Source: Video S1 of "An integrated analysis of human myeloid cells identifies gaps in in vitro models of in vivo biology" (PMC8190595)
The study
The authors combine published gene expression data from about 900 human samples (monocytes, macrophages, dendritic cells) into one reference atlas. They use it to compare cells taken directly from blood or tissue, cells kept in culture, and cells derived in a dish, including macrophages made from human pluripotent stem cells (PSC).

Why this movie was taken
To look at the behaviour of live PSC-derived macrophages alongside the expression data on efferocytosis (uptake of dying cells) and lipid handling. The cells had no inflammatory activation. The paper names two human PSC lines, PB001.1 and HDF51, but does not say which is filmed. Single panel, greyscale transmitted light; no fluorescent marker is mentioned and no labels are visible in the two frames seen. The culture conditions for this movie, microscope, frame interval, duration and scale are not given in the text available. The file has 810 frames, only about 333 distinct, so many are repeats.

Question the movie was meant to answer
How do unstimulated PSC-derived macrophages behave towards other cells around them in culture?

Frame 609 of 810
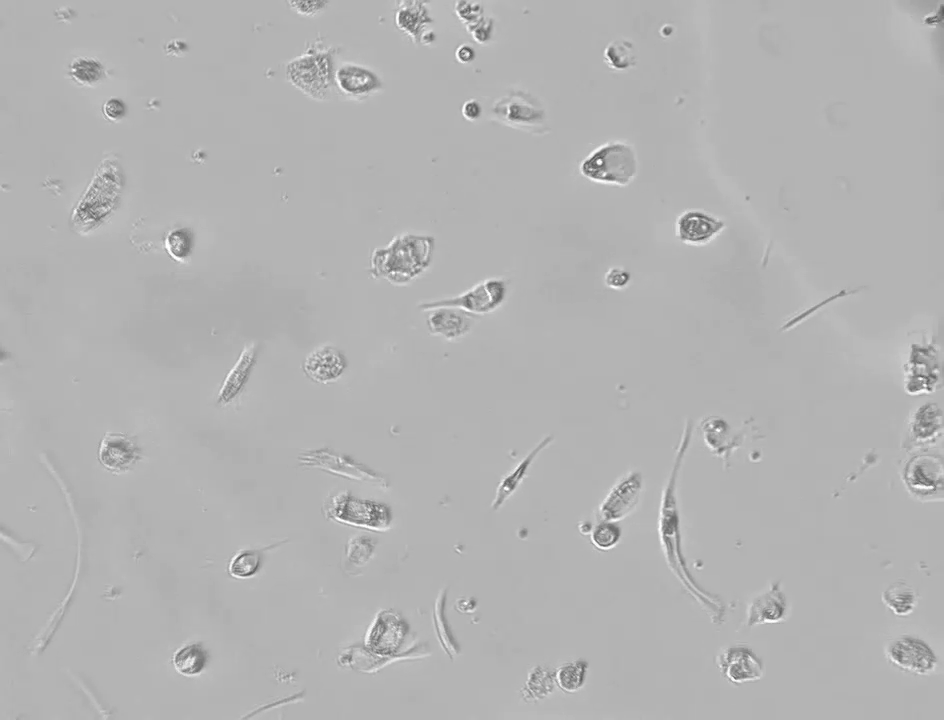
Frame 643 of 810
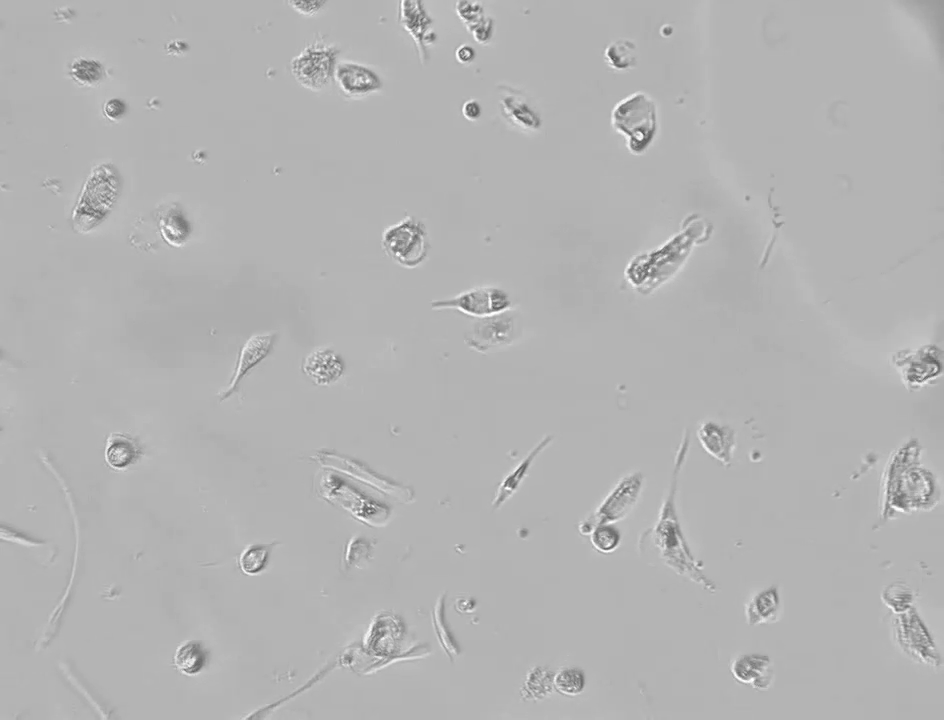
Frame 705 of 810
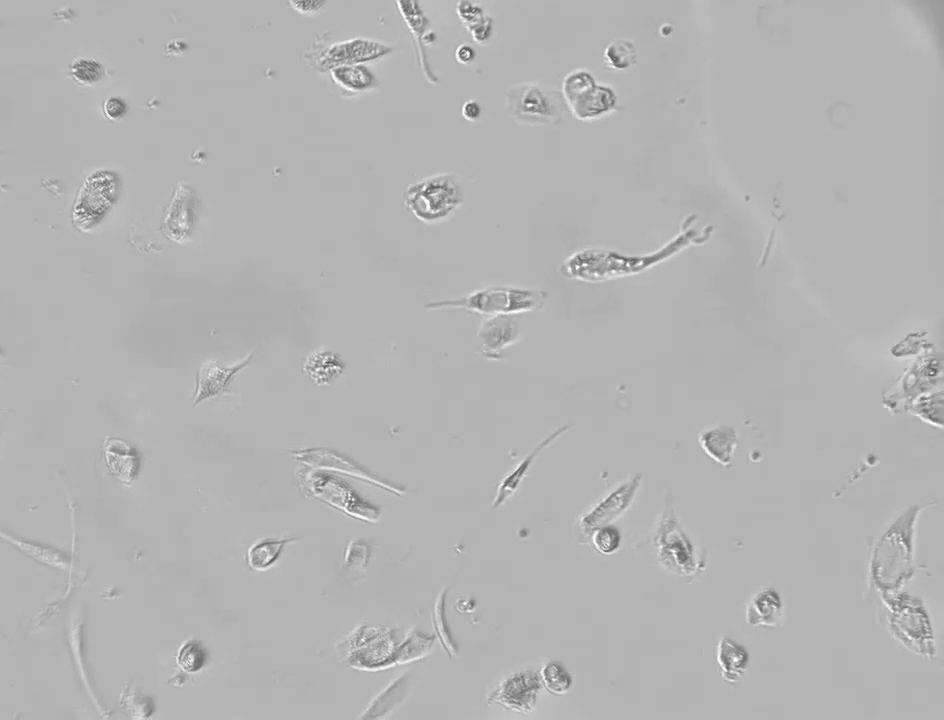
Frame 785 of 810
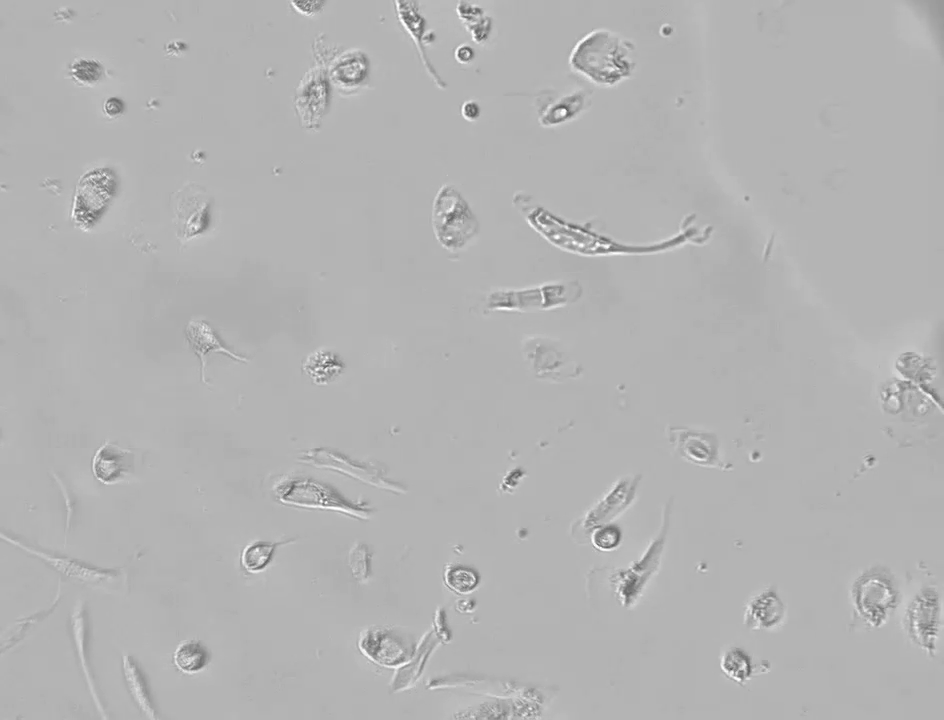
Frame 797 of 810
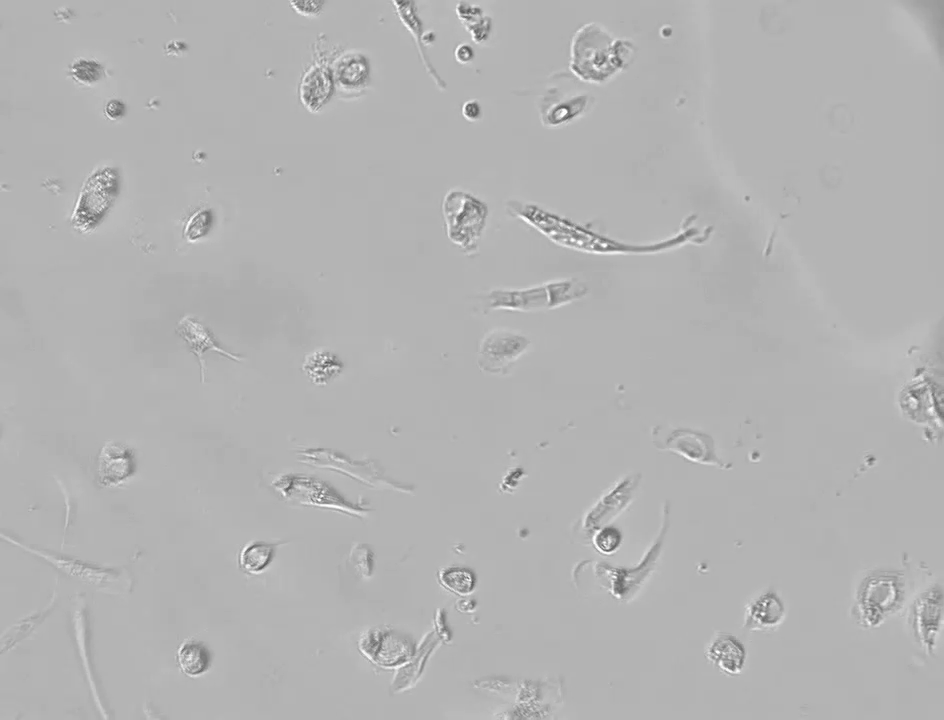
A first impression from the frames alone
A small round cell fixed in place since frame 1 disappears as the elongating macrophage crosses it, and its site later looks bare. Seen: this small round body keeps its place from frame 1 to 637, budding and withdrawing a side lobe at frames 46-114. At 637 the elongating macrophage lies beside it. At 643 the macrophage's leading end, with a dark rounded lump, occupies the spot and the small cell is no longer separate. By 774-797 only the thin neck lies nearby, and no round body shows at the old site. The notes missed this, and it qualifies the summary's view that round bodies survive contact. Inference: rapid engulfment during a crawl is plausible. Being stuck to the cell, pushed away or detached are the alternatives. This is a stronger whole-body uptake candidate than the two rods.

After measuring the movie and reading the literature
Macrophage pulls in and probably swallows a dead-looking cell
A small cell wanders, collapses and lies motionless for more than half the movie, until a nearby macrophage reaches it, the body shifts toward the macrophage over a few frames and disappears within its outline, leaving the spot bare.

First the limits. This is one event in the paper's only movie. Closure of the cup, digestion and the kind of death cannot be tested, because there is no depth information, dye or time base.

The first reader saw a small round cell vanish as a macrophage passed over it and thought engulfment plausible. The pixels support that and correct two details. The body was not fixed from the start: it wandered about 30 px and back by frame 121 while pushing out and withdrawing a lobe. At 125-129 it swelled, and at 131-145 it lost contrast and carried a pale bubble. After that it was inert, with same-site correlation of at least 0.90 from 161 to 637, across about 188 changing frames. It looks like lytic death; that is inference.

A macrophage about 90 px away kept its centre within a few pixels and an area of about 1,500-1,900 px from frame 61 to 571, then spread from about 631. At 637-641 the inert body shifts about 14 px toward it, against the macrophage's advance, and rounds up. A speck or process tip lies in the gap at 637; that it did the pulling is not shown. At 643 the body is within the outline. The old site is later flat, and a whole-frame search finds no match above background.

A census puts this in proportion. Of 15 inert bodies, 3 vanish at contact with a macrophage (this one and two rods), 9 stay at or close to their sites, and 3 have unresolved fates. Only 1 of 15 shows the shift followed by whole disappearance. Two cases speak against a simple rule: a body at (618,56) was first touched without uptake, and a speck at (346,657) appears to be carried along a process. That second case raises the main rival here, carriage on the surface, to about 15%. The lump is also lost among granules after about 651, and the area gain is mostly earlier spreading. Engulfment remains the best reading, at about 78%.

The paper states that active engulfment and clearance are clearly observed in this movie. Its arrows mark other events, and Figures 4-6 and the graphical abstract show no such images. The event is an unmarked example of the authors' claim. The nearest opened precedent shows macrophage death followed hours later by uptake by another. What is left, the lytic look and the shift before uptake, rests on one case. It is real, useful as illustration, and expected.

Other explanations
(a) Stuck to the surface or underneath and carried off: about 15%. For: no depth information; the speck at (346,657) appears to be carried on a process. Against: at 643 it lies within the outline and no separate round profile reappears, though the cell thins and leaves the site.
(b) Detached and floated away: about 3%. Against: it moves into the macrophage over consecutive frames; the untouched body at (472,110) does not move.
(c) Dormant living cell that moved over by itself and was then eaten or fused: about 3%. For: motile before 121. Against: collapse, then about 188 frames without shape change.
(d) Splice, drift or focus: under 1%.

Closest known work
Nearest: PMC6571464 (opened, passages): time-lapse of a cultured macrophage dying (0-8 h) and being eaten later by another (16-32 h). Same death, delay, uptake order; there called apoptosis, here the collapse looks lytic. What is left as new is only that look and the visible shift, in one event.
PMC8190595 (source, passages): general claim from this movie.
PMC7262594 (opened): fly macrophages envelop corpses or draw in small pieces with filopods; here a whole body, in human cells.
PMC3791455 (opened): filopodia hold surface-bound bacteria, a lamellipodium lifts them; filopodia alone did not move them. It cites work on filopodia as pulling tentacles that I did not find openly.
PMC8149813 (opened): iPSC macrophages engulf added apoptotic cells; population assays.
PMC11695261 (opened): ruptured macrophage corpses recognised by dendritic cells.
PMC6396166 (abstract only): necrotic and apoptotic thymocytes engulfed equally.

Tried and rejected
Area gain as proof of uptake: rejected, spreading begins before contact. Following the lump to the end: fails after about 651. Body at (607,538) as control: its own appearance changes too much. A general rule that contact means uptake: rejected, touched bodies have mixed fates. Directed sensing of the corpse: one approach, not testable. Delay in hours: no frame interval found. One script failed for memory and was rerun.

